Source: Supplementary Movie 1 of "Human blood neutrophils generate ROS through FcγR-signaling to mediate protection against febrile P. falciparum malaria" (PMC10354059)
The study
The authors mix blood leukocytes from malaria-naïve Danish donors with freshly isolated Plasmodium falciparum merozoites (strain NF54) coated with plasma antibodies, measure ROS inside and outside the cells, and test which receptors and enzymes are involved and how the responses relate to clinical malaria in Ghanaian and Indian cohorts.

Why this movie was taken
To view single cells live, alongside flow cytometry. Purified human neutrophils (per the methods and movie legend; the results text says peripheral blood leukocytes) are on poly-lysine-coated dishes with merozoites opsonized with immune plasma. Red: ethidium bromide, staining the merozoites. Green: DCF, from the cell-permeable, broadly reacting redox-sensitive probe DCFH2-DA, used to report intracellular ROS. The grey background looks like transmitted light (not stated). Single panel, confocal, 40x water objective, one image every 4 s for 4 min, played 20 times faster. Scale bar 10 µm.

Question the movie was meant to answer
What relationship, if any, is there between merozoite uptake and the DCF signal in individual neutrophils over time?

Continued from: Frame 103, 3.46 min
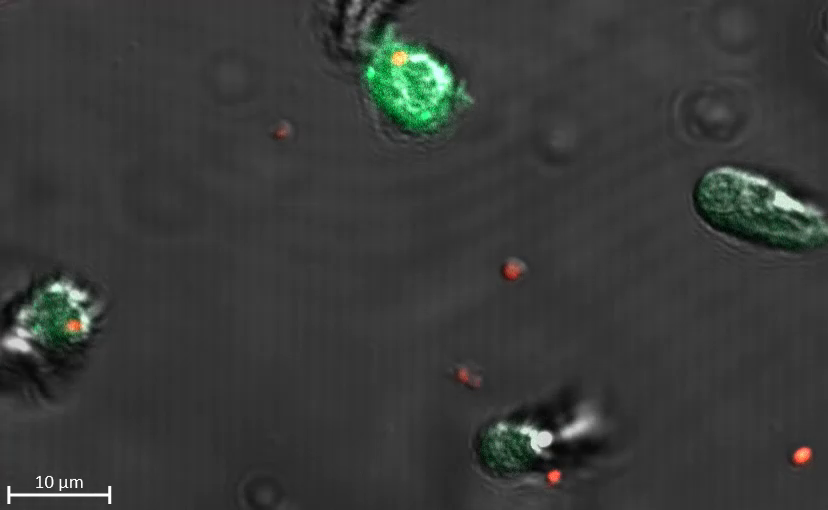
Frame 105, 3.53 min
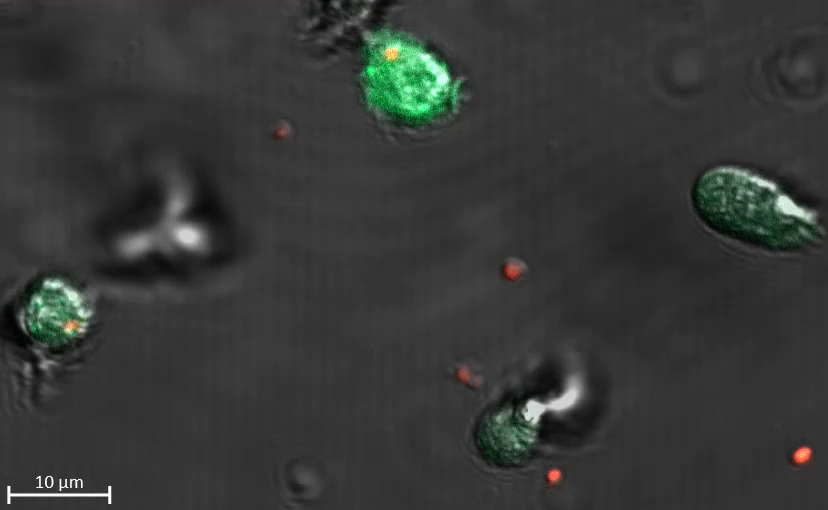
The second neutrophil rounds into a compact near-sphere within one imaging step. Its tall refractile folds shrink to a wispy fringe on one flank, as expected if cortical contraction outpaces actin-driven ruffling. Its merozoite cargo stays inside, hardly displaced, so the phagosome appears stable while the surface collapses. DCF looks stronger and more even, by up to a fifth in the brightest regions, but as in its earlier rounding, thicker cytoplasm or a focus change could explain this without new oxidation.

The first neutrophil blunts its process and spikes. One of its compact DCF spots, on the rear flank, drops from view, while another stays on the margin about 2–3 µm from the parasites, where it has been for several images. A surviving spot is more like dye held in a small organelle or pocket than a passing fold of the edge, but it does not mark a parasite. The merozoites remain enclosed, without a DCF rim.

The third cell swings its folds to a new angle and slides about 1 µm further from the stationary merozoite, leaving a clear gap: if they touched, no firm attachment formed. The fourth shortens slightly. Both stay faint. A three-armed refractile body, perhaps another cell, arrives above focus, so its lack of DCF says nothing.

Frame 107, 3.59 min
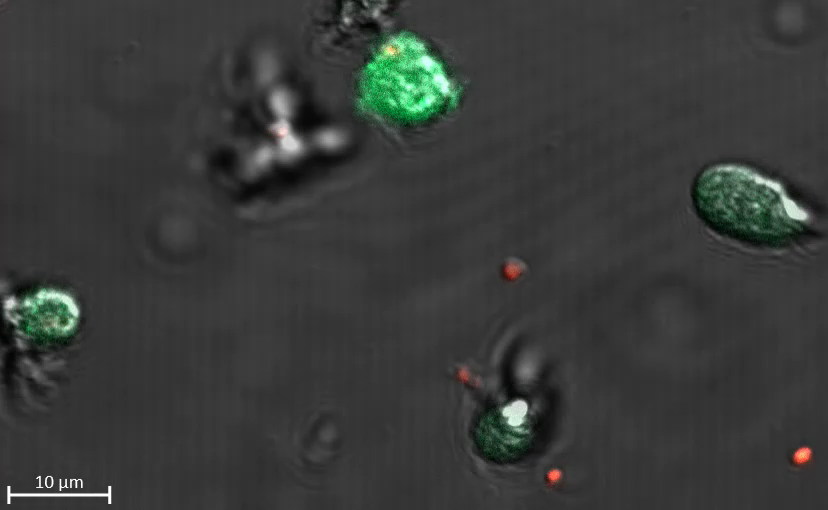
The first neutrophil changes from an oval to a rounder outline within one imaging step without gaining area, and its DCF evens out rather than increasing: signal in the cell body is essentially unchanged. The compact spot on its margin weakens, perhaps by leaving focus. Its ethidium spot also dims close to the margin, which again points to a focus or height change, and no DCF rim surrounds the parasites. Redistribution of dye already oxidized therefore explains this image better than a new burst.

The second neutrophil shifts about 1 µm away from its parasite-facing flank toward its reappearing refractile folds, probably a new ruffling front. Its merozoite signal nearly vanishes. As before, this probably means the cargo left focus, since digestion would be slower. DCF is almost unchanged and looks strongest toward a pale refractile rim, so a new burst is not established.

The third cell gathers its folds into a compact knob and the fourth pulls in its tapered end; both remain parasite-free with faint DCF. The three-armed body, probably a cell, drifts about 15 µm, too fast for crawling, and now overlies a stationary merozoite. That is overlap, not evidence of capture.

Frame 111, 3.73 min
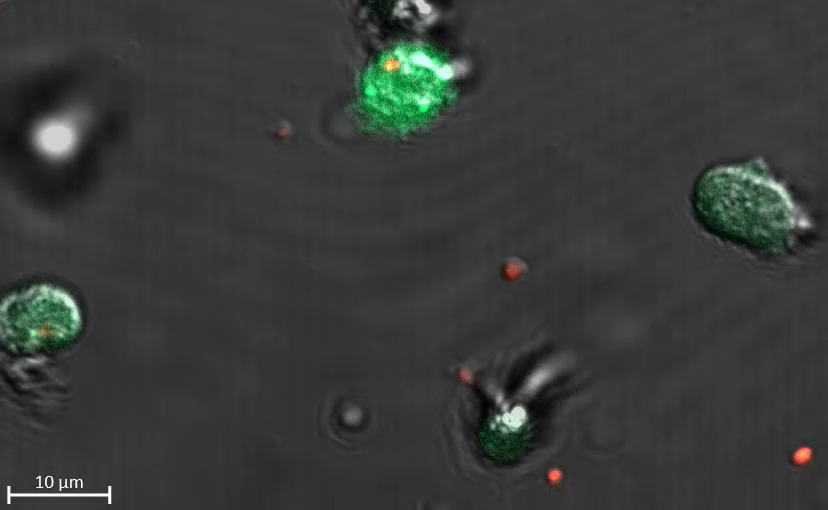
The second neutrophil respreads with its merozoite cargo still inside. Its body broadens as its refractile folds shift and shrink, and the ethidium spot returns by 3.66 min, confirming that the near-disappearance was a focus effect, not digestion. DCF rises by about a tenth across the cell although it is spreading, so some oxidation may be continuing. A small DCF-bright spot also lies beside the parasites at 3.73 min. This could be a phagosome-associated oxidation site or a trapped pocket of dye; one brief spot cannot decide.

The first neutrophil keeps strong DCF, with pale patches that are probably refractile membrane and compact DCF spots that return several micrometres from its parasites, whose ethidium signal sharpens again. Neither kind of structure marks a phagosome.

The three-armed body leaves its merozoite behind, so that overlap was not capture, and briefly meets the first neutrophil's edge before moving off.

The third cell splits its folds into two arms. One leans toward a loose parasite clump on the far side from the merozoite it slid away from, nearly reaching it without moving it. The fourth retracts its tail and broadens. Both keep weak DCF.

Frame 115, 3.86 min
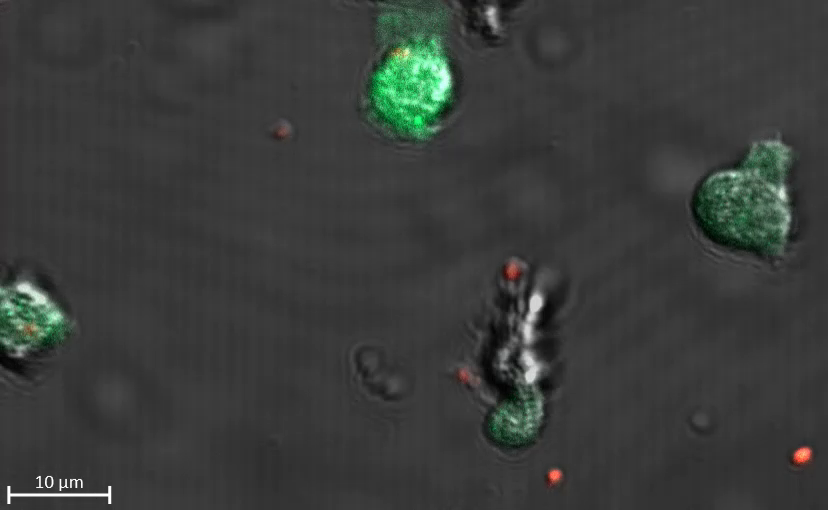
The first neutrophil spreads a new front from its parasite-bearing side: a broad, thin veil appears by 3.80 min and fills with DCF by 3.86 min, while the body rounds up. The two merozoites stay at its base. DCF is strong and more even in the rounded body and weak in the veil, as expected if cell thickness largely sets brightness, so no new burst is evident.

The second neutrophil tapers to a point as its refractile folds give way to a rim on the opposite flank, and its cargo stays inside. The DCF-bright spot beside the parasites is gone by 3.80 min, arguing against a lasting phagosomal oxidation site.

The third cell merges its two arms into one long, refractile column, whose tip reaches or overlaps a free merozoite that does not move. This may be first contact, not capture. Its body looks slightly brighter in DCF, but it also changes shape and focus. The fourth pushes out a flank lobe several micrometres long, still parasite-free and weak in DCF.

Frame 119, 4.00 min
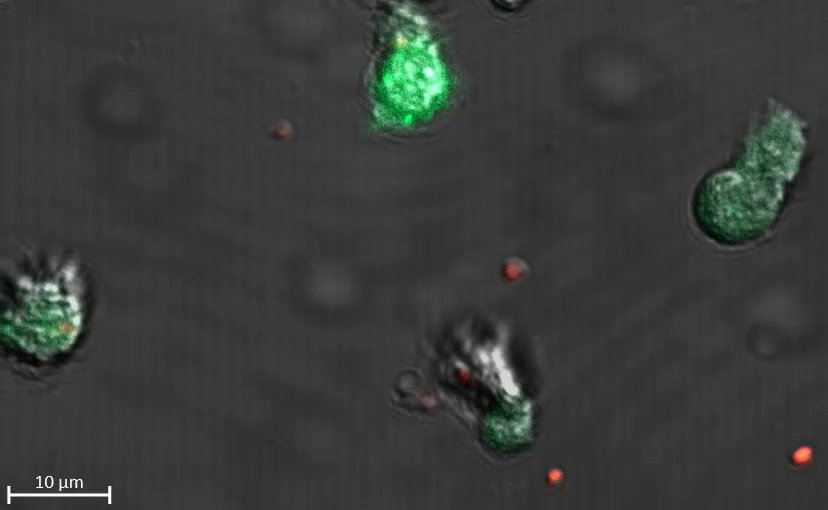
The third neutrophil pulls back from one parasite and sweeps its folds over others. By 3.93 min its long column withdraws from the distant merozoite, which stays put, so that reach made no firm attachment. The shortened folds then swing over the loose parasite clump beside the cell. This could be early capture, but the clump has not moved, and overlap cannot prove uptake; the merozoite the cell slid away from earlier remains free on the other side. DCF in this cell stays weak.

The fourth cell pours granular cytoplasm into its flank lobe, becoming two-lobed with little change in DCF. The second carries its cargo about 3–4 µm to the opposite margin, its ethidium dimming and returning on the way, with DCF still modest. The first fills its veil with cytoplasm, parasites still at the base, while strong DCF remains in the body.

Overall, the strongest DCF belongs to a parasite-carrying cell, but that cell began bright and brightened gradually, with no step as its second parasite appeared. The parasite-free fourth cell gained about as much DCF, in absolute terms, as either carrier since coming into focus. The movie therefore shows slow oxidation in all four cells, and the link to uptake remains suggestive at best.

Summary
Antibody on merozoites probably engages neutrophil Fcγ receptors, which can drive both actin-based engulfment and NADPH oxidase; with merozoites, uptake by neutrophils depends mainly on FcγRIIIB, and most neutrophils took up parasites within 1 min in a related assay (PMC8376957). DCF accumulates as its probe is oxidized. The first neutrophil starts with one parasite probably inside, another at its margin and moderate DCF (0.00 min). A second parasite is distinct in its body by 1.36 min, and both then travel with the cell. Its DCF rises about 2.5-fold over the movie, almost steadily, through many changes of shape. The second neutrophil meets a cluster at 1.08 min, shows DCF from about 1.22 min, wraps the parasites around 2.0 min, draws them inward at 2.85 min and carries them as cargo by 3.19 min. Two cells without visible internal parasites, the third and fourth, remodel just as vigorously. They too brighten continuously once in focus: the fourth more than doubles between 2.6 and 4.0 min, and the third nearly so.

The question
Only weakly. The brightest cell carries two parasites, which fits an association. However, it was already positive at the start, and its rise shows no sustained step when the second parasite appears (1.29–1.36 min). The second neutrophil shows weak DCF before enclosure (1.22 min) and brightens by about half as it wraps the cluster (1.90–2.17 min), but without a burst at the parasites. Most tellingly, between about 2.6 and 4.0 min the first, second and parasite-free fourth cells gain similar absolute amounts of DCF, and the third somewhat less. On this evidence the rate of oxidation does not track visible parasite load. The first cell's higher level may reflect earlier engagement, longer attachment or exposure, or better probe loading. No lasting DCF rim marks a phagosome. The movie does not establish order, proportionality or causation. These comparisons rest on one focal plane, the movie's display scale and four cells.

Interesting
DCF rises in cells without visible parasites (third and fourth, 2.6–4.0 min). Adhesion to poly-lysine, hydrogen peroxide or oxidized dye from neighbours, light or parasites outside the focal plane could contribute. DCFH probes are known to be prone to photooxidation and autoxidation (PMC3833391), and free parasites lose ethidium signal during the movie, one to about a third while staying in place, which is compatible with substantial light exposure or dye loss. I am confident of the rise, not of its cause. Parasite-free dishes, reduced illumination, extracellular catalase and oxidase inhibition would separate these.

Two parasite-carrying neutrophils differ greatly in DCF level (2.85, 4.00 min) yet gain it at similar rates late in the movie. This points to different histories more than different current activity. Recording from before contact with a loading control would test it.

Compact DCF spots form in the first neutrophil: 4–5 µm from its parasite at 0.47–0.75 min, 1–2 µm from its parasites in most images from 1.70 to 2.24 min, and several micrometres away again later. They could be granules, other organelles or local oxidation. Because they also form away from parasites, they are not evidence of phagosomal ROS; granule and phagosome membrane markers would identify them.

Some close encounters do not lead to capture: the third cell leaves the merozoite near its rear behind (2.85–4.00 min) and withdraws from another after a long reach (3.86–3.93 min). Uneven antibody coating, receptor polarity or separation in depth could explain this. I am confident these parasites remained free, less so that they were touched. Z-stacks with labelled IgG and Fcγ receptors would show whether coating or receptor position predicts capture.

